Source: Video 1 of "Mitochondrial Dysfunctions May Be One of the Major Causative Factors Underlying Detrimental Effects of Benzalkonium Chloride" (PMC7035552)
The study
The authors test what benzalkonium chloride (BAC), a cationic preservative used in eye drops, nasal sprays and cosmetics, does to isolated rat liver mitochondria and to living yeast cells.

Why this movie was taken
It is the untreated control for a time-lapse of cells exposed to 45 µM BAC. The cells are Dipodascus magnusii, a yeast with giant cells, strain VKM Y261, harvested in exponential growth, washed in PBS (pH 5.5), stained for 30 min with 200 nM MitoTracker Green FM and resuspended in fresh growth medium without BAC. The single panel is shown in greyscale: bright signal is MitoTracker Green, which labels mitochondria independently of membrane potential. Imaged on a fluorescence microscope with a 100x oil objective, stated as one image every 30 s for 25 min. The printed clock (apparently min:s) runs from 00:00 to 25:00; the file has 46 frames, fewer than that interval would give, so rely on the clock. Scale bar 10 µm.

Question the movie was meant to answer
What do the mitochondria look like in living, untreated cells, and does their shape or arrangement change over the 25 min of imaging?

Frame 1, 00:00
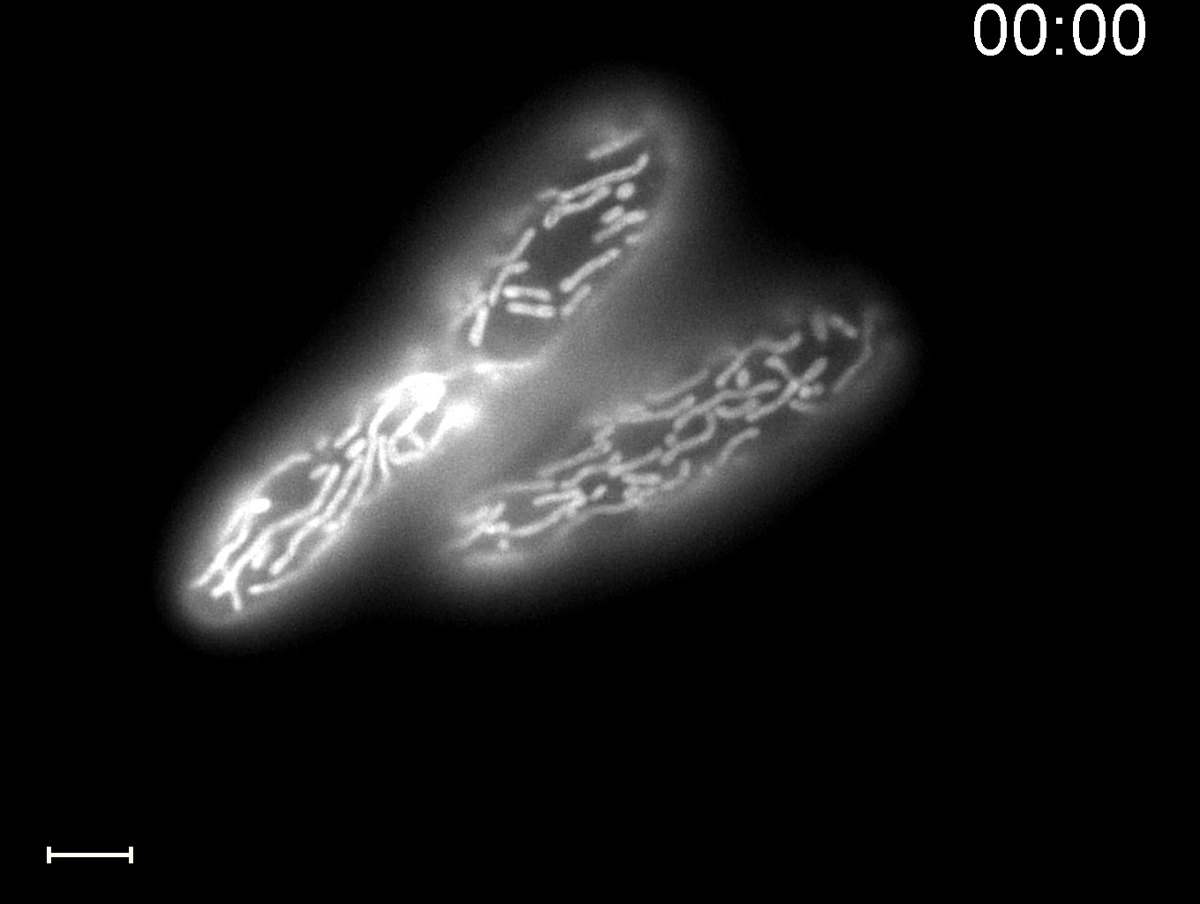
These Dipodascus magnusii cells are tens of micrometres long, large enough for single mitochondria to be followed. In yeasts generally, mitochondria form a dynamic reticulum: fusion joins tubules and mixes their contents, Dnm1-driven fission cuts them, and the cytoskeleton positions them, mainly actin in budding yeast and microtubules in fission yeast (PMC9409391). In this species, oxidative stress collapses the reticulum into many small pieces (PMC7830518), which is the kind of change BAC might cause. This BAC-free control tests whether staining, mounting and repeated illumination do so on their own. MitoTracker Green reports where mitochondria are, not how well they are energised.

At the start, the mitochondria are mostly elongated, but each cell arranges them differently. The separate cell has winding tubules that appear to branch and close into loops along its length, as expected when fusion is active. Of the two cells meeting end to end, probably after division, one carries long filaments parallel to its axis and a dense, bright mass near the shared end, probably crowded or overlapping mitochondria. Its partner has shorter, separate rods and one round body around mitochondria-free spaces, probably vacuoles or nuclei, since this fungus is multinucleate (PMC9506286). Its rods look about as thick as the tubules next door, roughly 1 µm, so they are shorter rather than swollen. That cell may already favour fission, or some connections may lie out of focus. The later comparison must therefore be made within each cell.

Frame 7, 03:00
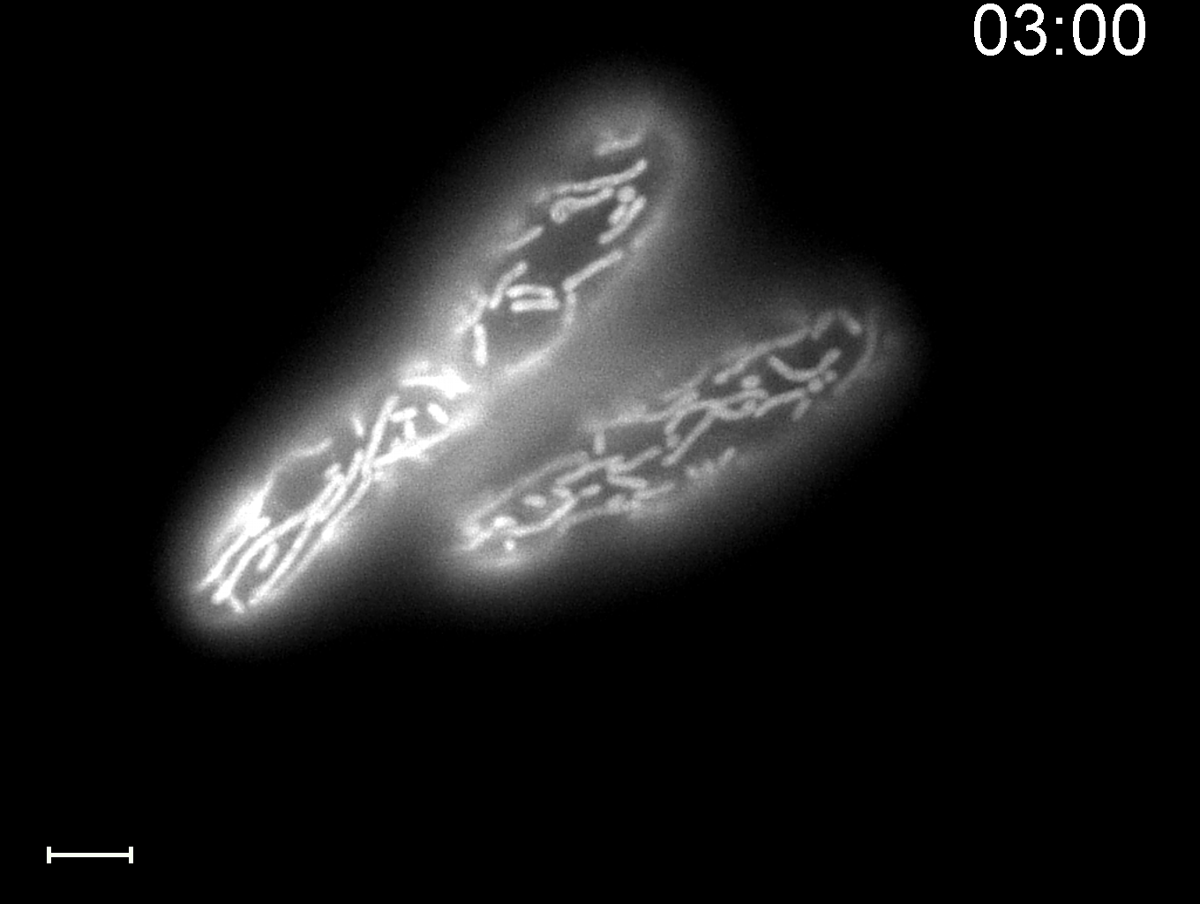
The mitochondria keep rearranging without turning into fragments, as in a healthy network that is continually transported and remodelled. The clearest change is in the filament-rich cell: its dense mass near the shared end gradually thins and by 03:00 resolves into a narrow band with short rods beside it, while the loop next to it is lost. That supports the mass having been crowded mitochondria rather than one swollen body. They probably slid apart or left the focal plane; bleaching alone would not reshape them. Some fission may have produced the rods, but no cut is resolved. The long filaments toward the opposite end persist and shift sideways, probably along the cytoskeleton.

In the partner cell, the paired rods stay side by side and barely move, perhaps tethered, and the mitochondria-free spaces persist, so mobility differs locally. In the separate cell, the central loop rounds up by 02:00 and is drawn into a narrower, straighter-sided loop by 03:00, so its tubules are pulled into a new shape without visibly coming apart, and most remain elongated. Three minutes of illumination has therefore not caused wholesale fragmentation or swelling.

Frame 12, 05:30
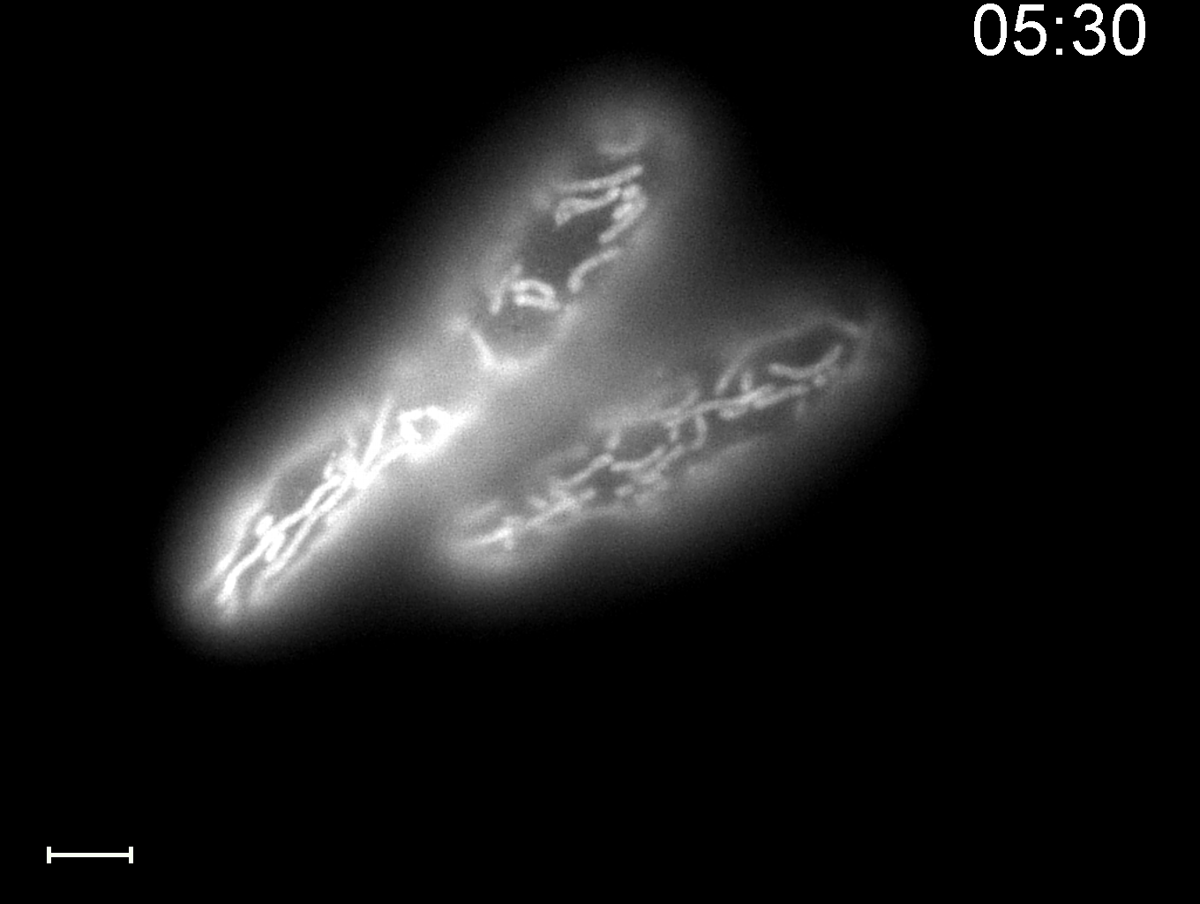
The mitochondria continue to move and change contacts while keeping their tubular form. In the filament-rich cell, the band near the shared end fades from view by 04:30, while the short rods beside it draw together and form an almost closed ring by 05:30. Because this ring assembles from separate pieces over about two minutes, it is better explained by rods meeting end to end than by one mitochondrion swelling. Fusion could join them, but touching or overlapping rods would look the same. The long filaments behind it look more tightly bundled at 05:30, but the outer ones blur in the same step, so a real gathering of filaments is not established.

The partner cell keeps its paired rods in place, but one repeatedly bows and straightens, so the pair is held locally without being rigid. A neighbouring straight rod also curves, showing flexibility without obvious thickening.

In the separate cell, side tubules blur and an axial strand dominates, most abruptly after 05:00. All three cells lose sharpness together then, so this is mainly a focal shift and not evidence of network collapse or mitochondrial loss.

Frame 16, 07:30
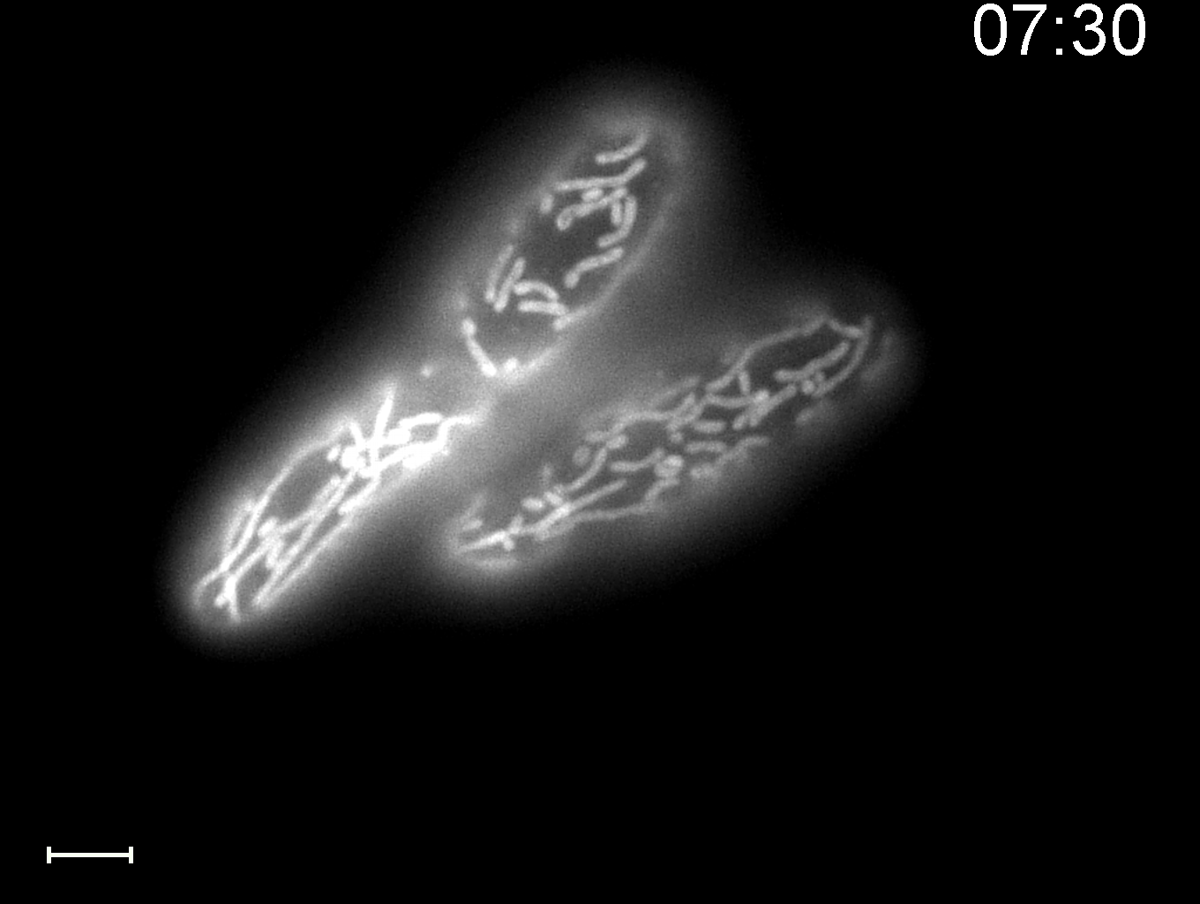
The filament-rich cell's ring proves short-lived: it opens by 06:00, flattens into side-by-side strands by 06:30, and by 07:30 consists of short rods plus a strand reaching toward the shared end. Coming apart this quickly favours rods that merely touched or overlapped, although brief fusion followed by fission remains possible. Behind it, the outer filament returns to view from 06:00, arching along a mitochondria-free space, probably a vacuole or a nucleus. The long filaments have kept their length and general layout, so their tighter look at 05:30 was probably mostly focus.

The separate cell's side tubules are visible again from 06:00 and clearer by 07:30, supporting the earlier reading of a focal shift rather than network loss. Short pieces now lie among its long tubules; some fission is possible, but tubules crossing the focal plane would look the same.

In the partner cell, the paired rods hold their place, and neighbouring rods come into sharper view without obvious swelling. All cells sharpen at 07:30, so newly visible mitochondria there are not evidence of growth.

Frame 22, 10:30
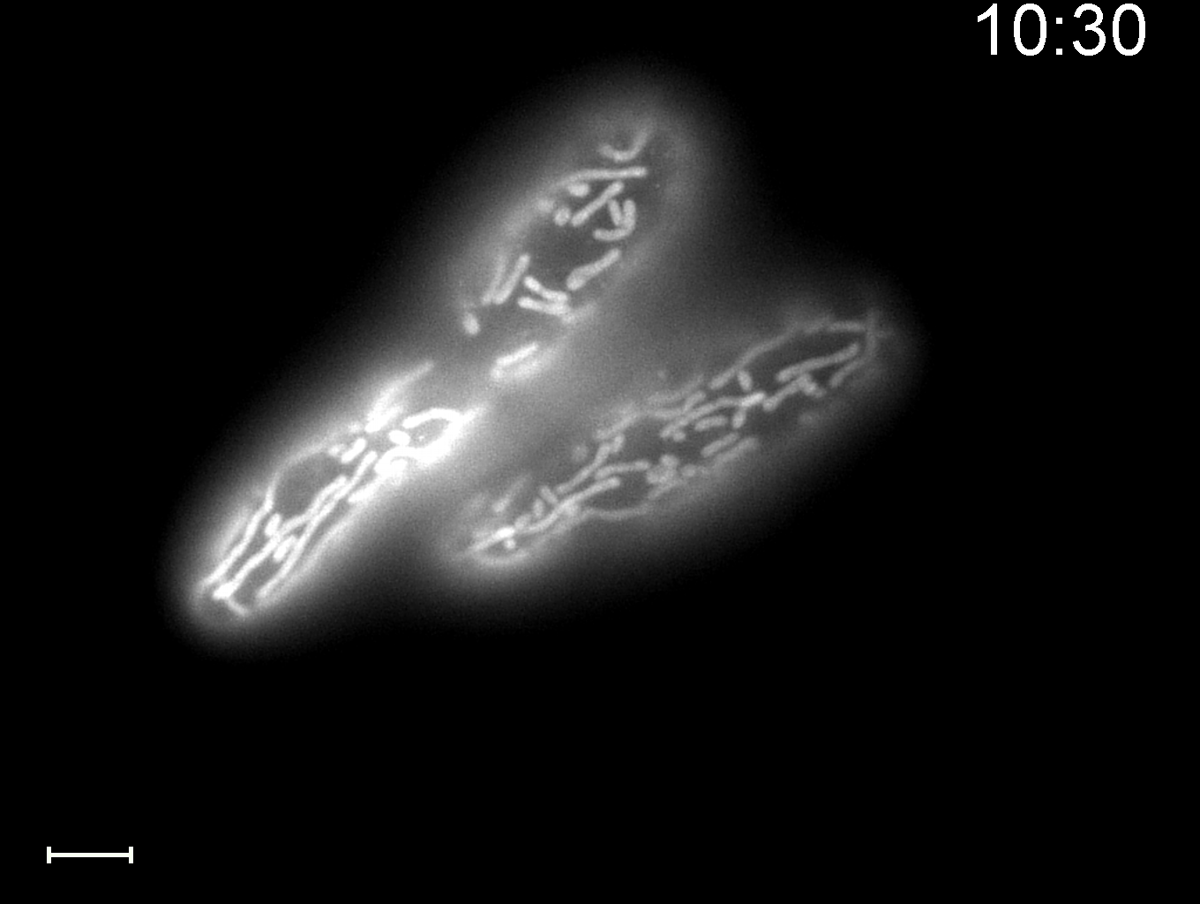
Mitochondrial remodelling is now concentrated on both sides of the shared end, while the rest of each cell's network largely holds. In the partner cell, the rod and spots lining that end read as a faint, nearly continuous arc by 09:00. At 09:30 a sharp, slender rod appears just inside the arc, which is still there, and the two lie side by side through 10:30. The rod therefore did not form by the whole arc contracting or swelling; it probably tilted or slid into focus beside it, though a piece may have separated from the arc. The paired rods farther in stay together but change angle, fitting flexible local tethering. Across the mitochondria-free space, another rod becomes club-shaped at one end, from a local bend, overlap or swelling.

In the filament-rich cell, the crossing strands curl by 08:30 and give way to short rods by 09:00. Some of these line up into an open loop by 10:30, so loops recur here, again without proving fusion. The long filaments persist.

The separate cell keeps its tubules and short pieces in much the same arrangement. After 10:30 min, there is still no progressive fragmentation.

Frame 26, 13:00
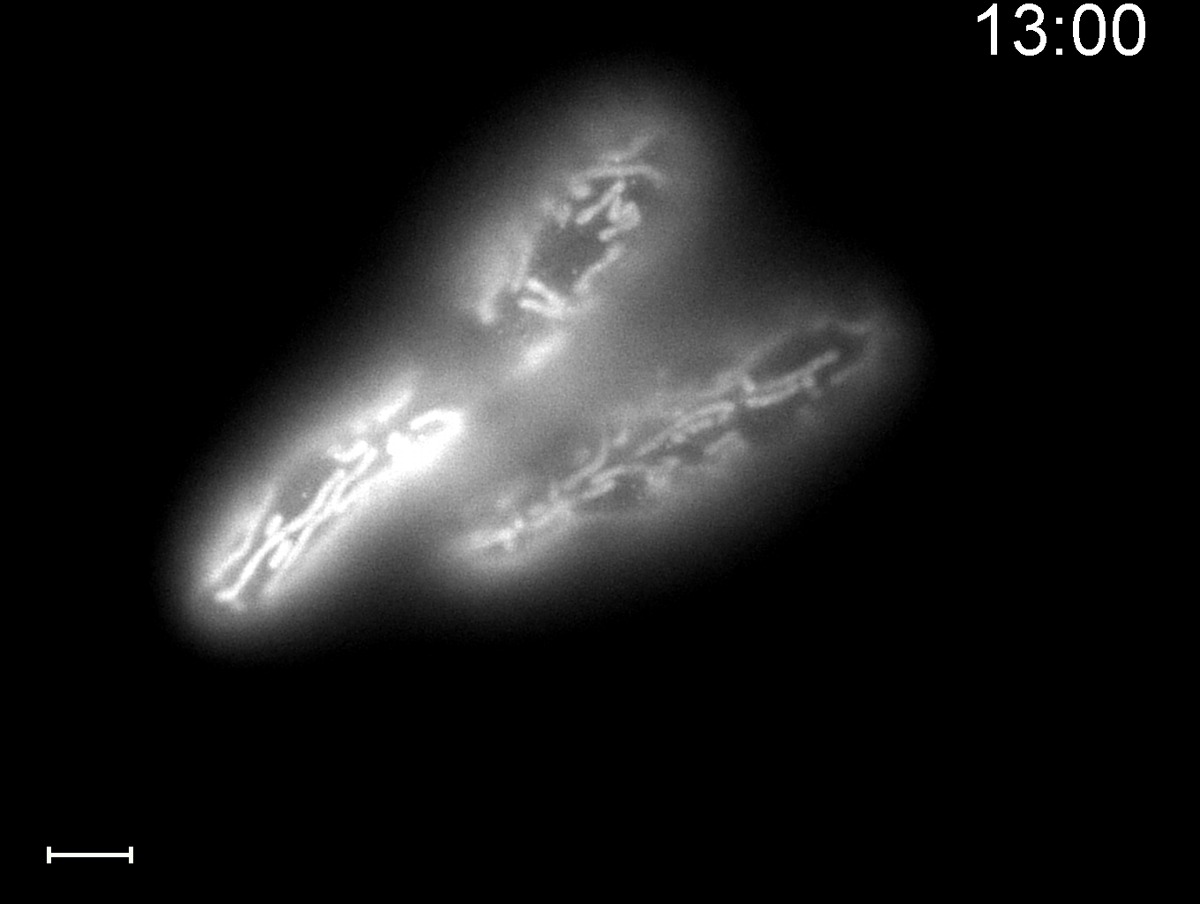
The mitochondria in all three cells keep flexing and changing contacts, and the clearest case is in the partner cell. Its paired rods bow apart into a nearly closed ring at 11:00. By 12:00, after a skipped time point, they are straighter but form a narrow V, closest at the ends nearer the separate cell, again fitting flexible mitochondria held together locally, perhaps at those ends. Across the mitochondria-free space, a club-shaped mitochondrion broadens at 11:00 but appears as a slender, wavy strand by 13:00. It probably unfolded or turned; partial loss of focus may contribute, but progressive swelling is not supported there. Beside it, a curved mitochondrion comes to look like a round bulb by 12:30–13:00, which could be a fold seen face-on, an overlap or a local swelling.

In the filament-rich cell, the open loop near the shared end persists throughout, outlasting the earlier ring, so contacts there vary in stability; fusion remains unproven. Its central long filaments also persist.

The separate cell's side tubules fade and its axial strands dominate by 13:00, as after 05:00. Mitochondria at the edges of the other cells blur too, so this is probably another focal shift rather than network loss, and the strands still in focus remain tubular.

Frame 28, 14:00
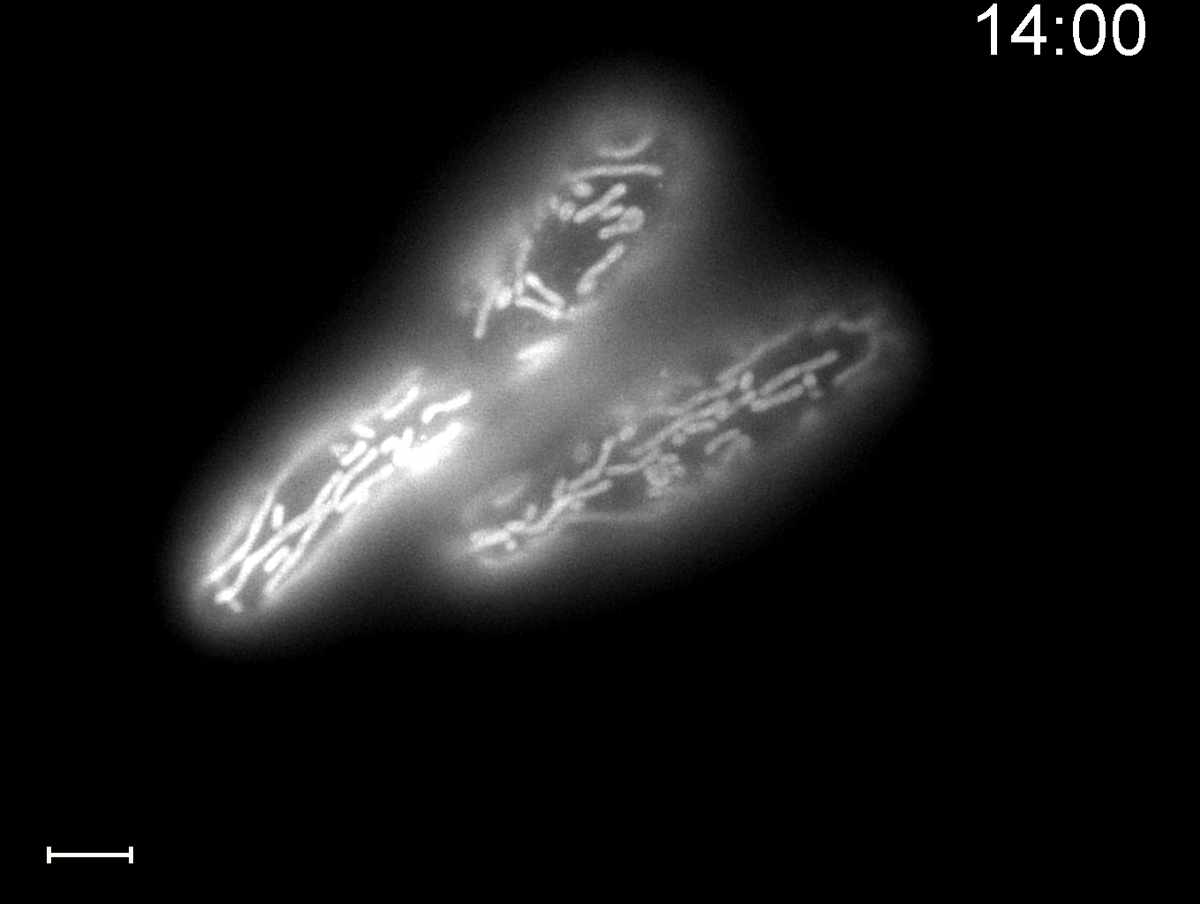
The filament-rich cell now loses the open loop that had persisted near the shared end: by 13:30 one arm stands apart as a short rod beside a bright band, and both remain separate at 14:00. The pieces keep their thickness, so this looks like mitochondria parting rather than swelling. Their separation again favours loose contact, but the focal plane changes in the same step, so fission or a different optical slice could also explain it. The long filaments persist.

The separate cell's side tubules and end loop return at 13:30 and stay visible, confirming that their earlier fading was mainly loss of focus and not network collapse.

In the partner cell, the paired rods keep their V, roughly 2.5 µm apart at the open end and 1.4 µm at the ends nearer the separate cell, which suggests the tether is at the closer ends. A nearby rod now points toward the shared end, while another, sharp in the gap only at 13:30, blurs or moves away. The control still shows local rearrangement without progressive fragmentation.

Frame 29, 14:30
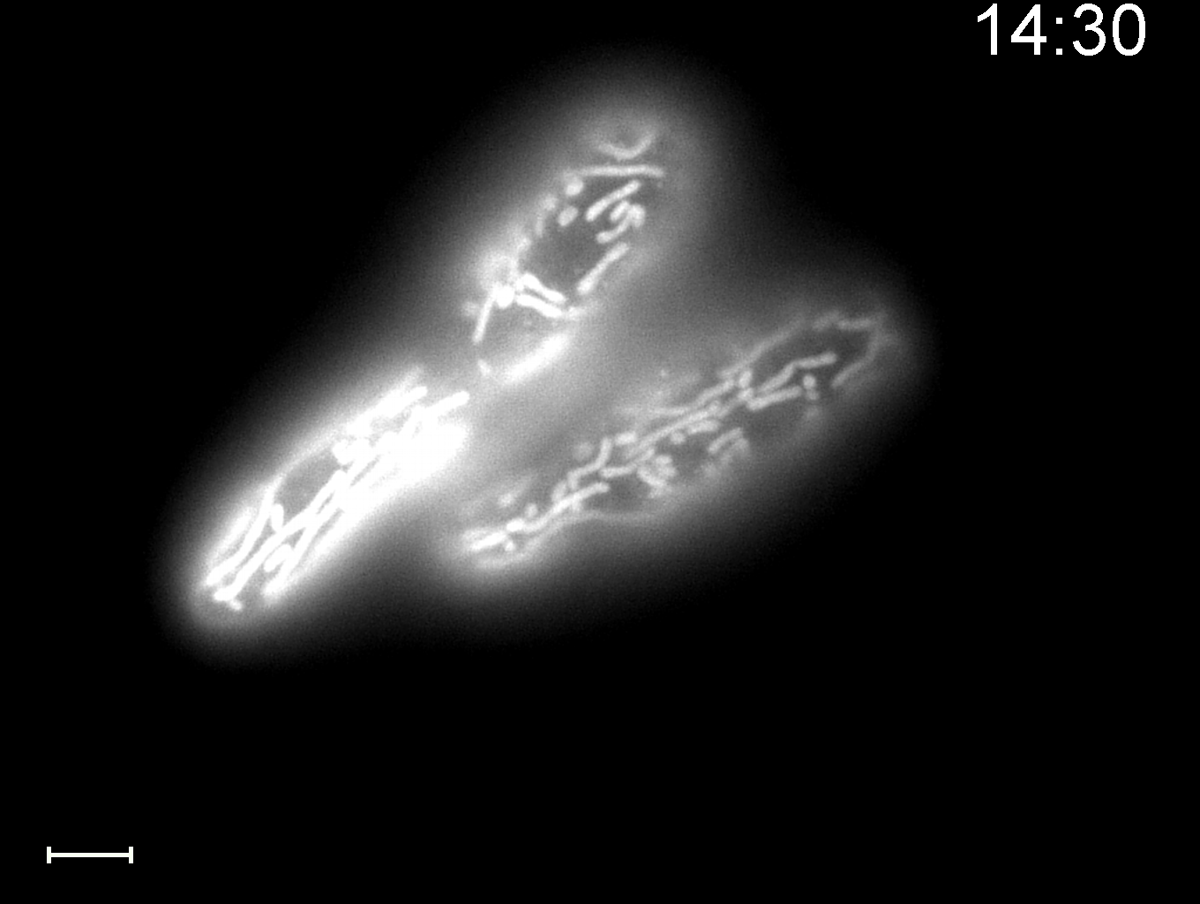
The mitochondria flex and re-angle within 30 seconds, with no sign that the networks are breaking up. In the partner cell, the paired rods become only slightly more parallel; the ends nearer the separate cell are still the closer pair, so a tether there remains possible. Across the mitochondria-free space, a wavy rod straightens, and a mitochondrion that seemed to end in a round bulb now looks like a hooked rod with a short neighbour. The bulb was therefore probably a bend or overlap, not swelling.

The separate cell's axial tubules and side loops persist, though a few strands become more kinked.

The filament-rich cell keeps its long filaments, but saturation hides the rods near the shared end, so fusion or clustering cannot be judged there. Background brightens too, suggesting an exposure or display change, perhaps with added out-of-focus light; it is not evidence of greater energisation or mitochondrial growth.

